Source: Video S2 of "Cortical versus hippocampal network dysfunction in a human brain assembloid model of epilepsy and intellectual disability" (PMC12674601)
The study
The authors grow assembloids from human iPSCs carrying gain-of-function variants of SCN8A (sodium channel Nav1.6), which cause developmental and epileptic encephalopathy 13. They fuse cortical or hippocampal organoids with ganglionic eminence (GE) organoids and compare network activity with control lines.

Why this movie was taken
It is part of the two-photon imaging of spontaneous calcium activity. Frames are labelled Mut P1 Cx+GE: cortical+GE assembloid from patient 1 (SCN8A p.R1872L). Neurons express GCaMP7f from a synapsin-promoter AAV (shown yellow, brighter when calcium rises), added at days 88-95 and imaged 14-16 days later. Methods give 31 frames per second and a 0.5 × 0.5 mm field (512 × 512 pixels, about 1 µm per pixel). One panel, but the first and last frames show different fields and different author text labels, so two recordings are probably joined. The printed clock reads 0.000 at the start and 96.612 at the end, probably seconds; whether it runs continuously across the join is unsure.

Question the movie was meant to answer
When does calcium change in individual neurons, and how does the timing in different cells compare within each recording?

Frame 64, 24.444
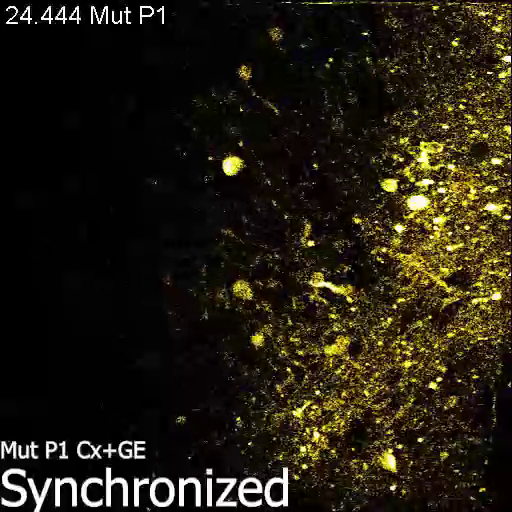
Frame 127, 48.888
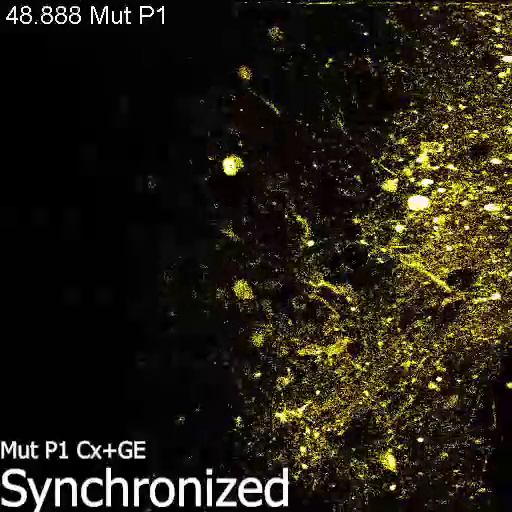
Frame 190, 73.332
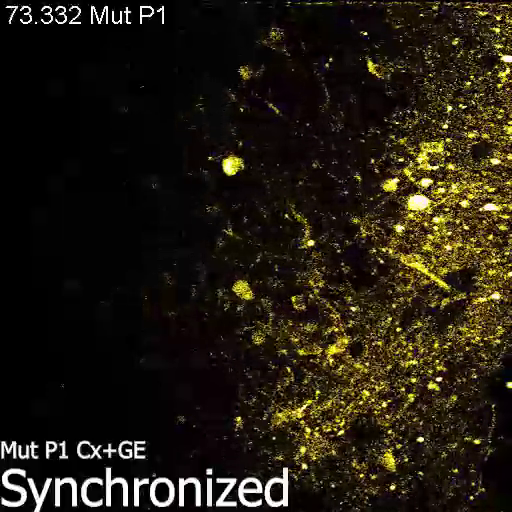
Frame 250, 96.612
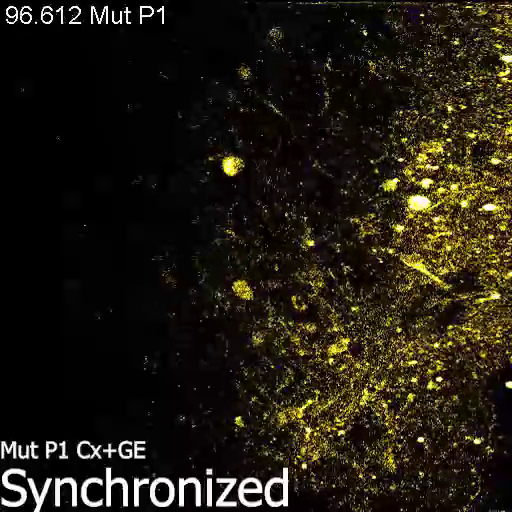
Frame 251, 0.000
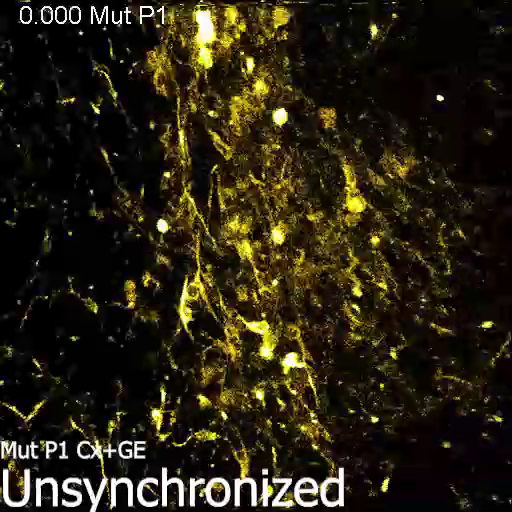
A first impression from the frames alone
The lag between two participating somata drifts in one direction, as if two weakly coupled slow oscillators were slipping past each other. Seen (timings from the notes): the distant soma reaches half-rise at about 12.0, 29.5, 49.3, 69.5 and 88.5 s, and the near soma at about 13.6, 31.4, 49.3, 66.0 and 85.4 s. The lag runs about -1.6, -1.9, 0, +3.5 and +3.1 s. Mean intervals are about 19.1 s for the distant soma and 18.0 s for the near one. Established: one recurrent burst normally recruits coupled neurons in well under a second. Inference: the cells may have their own slow cycles with similar periods and weak coupling, so the tight third event could partly be the point where the two cycles crossed. That differs from a network that fires as a unit and only changes its starting point. Five events cannot separate drift from random reordering.

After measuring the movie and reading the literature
One neuron slides from early to late
In one recording of a slowly pulsing human brain assembloid carrying an epilepsy mutation, 1 bright cell of 13 measured structures began ahead of the group and over five pulses slid about four seconds behind it, though five pulses cannot rule out chance.

The tests that would decide this, a recording of ten minutes or more and block of glutamate receptors, cannot be run here. What follows is one recording with five events.

The recording shows a slow rhythm, with bright transients about every 18 s shared by many structures. The first reader noticed that two somata do not keep a fixed order, and that is correct. The distant soma rises at 12.4, 30.0, 49.6, 69.6 and 88.8 s and the soma beside the ring-like neuron at 13.8, 31.7, 49.4, 66.3 and 85.6 s. The lag goes from about -1.5 to +3.2 s at any rise threshold tried. It is a slide with a plateau at each end, not a uniform drift.

The reading of two oscillators slipping past each other needs narrowing. Compared with the rest of the group, 11 of 13 clean structures, the near soma included, have no trend. The distant soma moves from 1.4 s ahead to 4.1 s behind, and one dim process, whose first event is ambiguous, moves the other way. The pair's drift is therefore mainly one cell leaving its place in the group.

Chance remains a serious rival. The pooled test finds no drift (ratio 2.02 against 2.00). The largest slope is matched in about 3% of event-order permutations. The cell's intervals are not significantly longer than the group's (t = 2.75, 3 df). The pair was picked by eye, and the structures were cleaned by eye. In favour of a real effect, its lag spread is about four times the median of the others, and the opening decays hint at an earlier lead, though that estimate depends on the template. Fading is unlikely, since the amplitude does not fall.

I put a cell with its own, slightly longer cycle at about 40% and chance ordering at about 40%. Coupling cannot be read from a slide of a third of a cycle. The mechanism and any role of the mutation are untested.

None of the five other movies has enough shared events to test drift. In hippocampal S6 and S4 most regions rise within 0.1-0.4 s of each other, tighter than here, but tissue and genotype differ.

The parts of the paper I read count cells active together, and Figures 2, 3 and 4 show no lag analysis. The nearest paper I opened describes intrinsic activity beneath network bursts in spinal cultures (PMC7198714). Phase slipping and gradual phase trends are known from hybrid circuits (PMC4022488, abstract only). What is left as new is one example of a sliding cell in a human assembloid.

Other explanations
1. Bounded recruitment jitter with a trend-like order by chance in a selected cell: about 40%, level with the best reading. For: five events, permutation p about 0.03, no pooled drift, lags of several seconds elsewhere. Against: the distant soma's spread is about four times the median of the others. The anti-correlated steps of the other cells (-0.67) and their small last-minus-first spread (1.32 s against 2.59 s for a random walk) say they do not random-walk, but pure timing noise gives the same.
2. Slow change in a driven cell (longer latency, lost input): about 15%. For: many cells dim through the recording. Against: this cell's amplitude rises from 93 to 113, and it fires before most of the group in events 1-2.
3. Artefact of threshold, compression or focus: under 5%. Lags of seconds exceed the frame step and survive threshold changes.
4. A slow front whose origin moves: possible in part. Against: one process about 100 µm from the distant soma (275,48) has slope +0.08; one structure cannot exclude complex routes.

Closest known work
Nearest opened: PMC7198714 (passages): in spinal cultures, blocking AMPA receptors stops network bursts and leaves asynchronous intrinsic activity in about a third of channels; the persistent-sodium blocker riluzole abolishes it. Same: intrinsic drive under network bursts. Differs: spinal tissue, electrodes, no 18 s cycle, no lag trend. Left as new: a single-cell lag slide in a human assembloid, one example.
Nearest in concept, not opened (abstract): PMC4022488: hybrid two-neuron circuits show phase locking or phase slipping with constant progression, and its title names gradual trends from slow noise in period. Differs: one neuron computational, dynamic-clamp inhibition.
PMC3704672 (not opened): burst leaders consistently fire first in cortical cultures; here an early cell becomes late.
PMC5955878 (not opened): a cell's participation in spike-wave seizures is not fixed.
PMC6739638 (opened, passages): synchronous and individual calcium activity in organoid-derived networks; no lag drift in passages read.
PMC13054417 (opened, passages): same group's protocol, downsampled frame period 0.3875 s, which supports reading the clock in seconds; cross-correlation up to 13 frames; no lag drift in passages read.

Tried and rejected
Automatic region list (38 regions; 23 after an SNR cut) held dim neuropil patches with steadily rising baselines, e.g. (411,395), (465,205), (342,433); their onsets and large slopes are meaningless on the traces, so I dropped them. This selection was by eye and after seeing slopes. Tested threshold, saturation, permutation and random-walk nulls, and back-extrapolation. S6 and S4 have too few events. Word-limited literature searches found no organoid paper on lag drift.

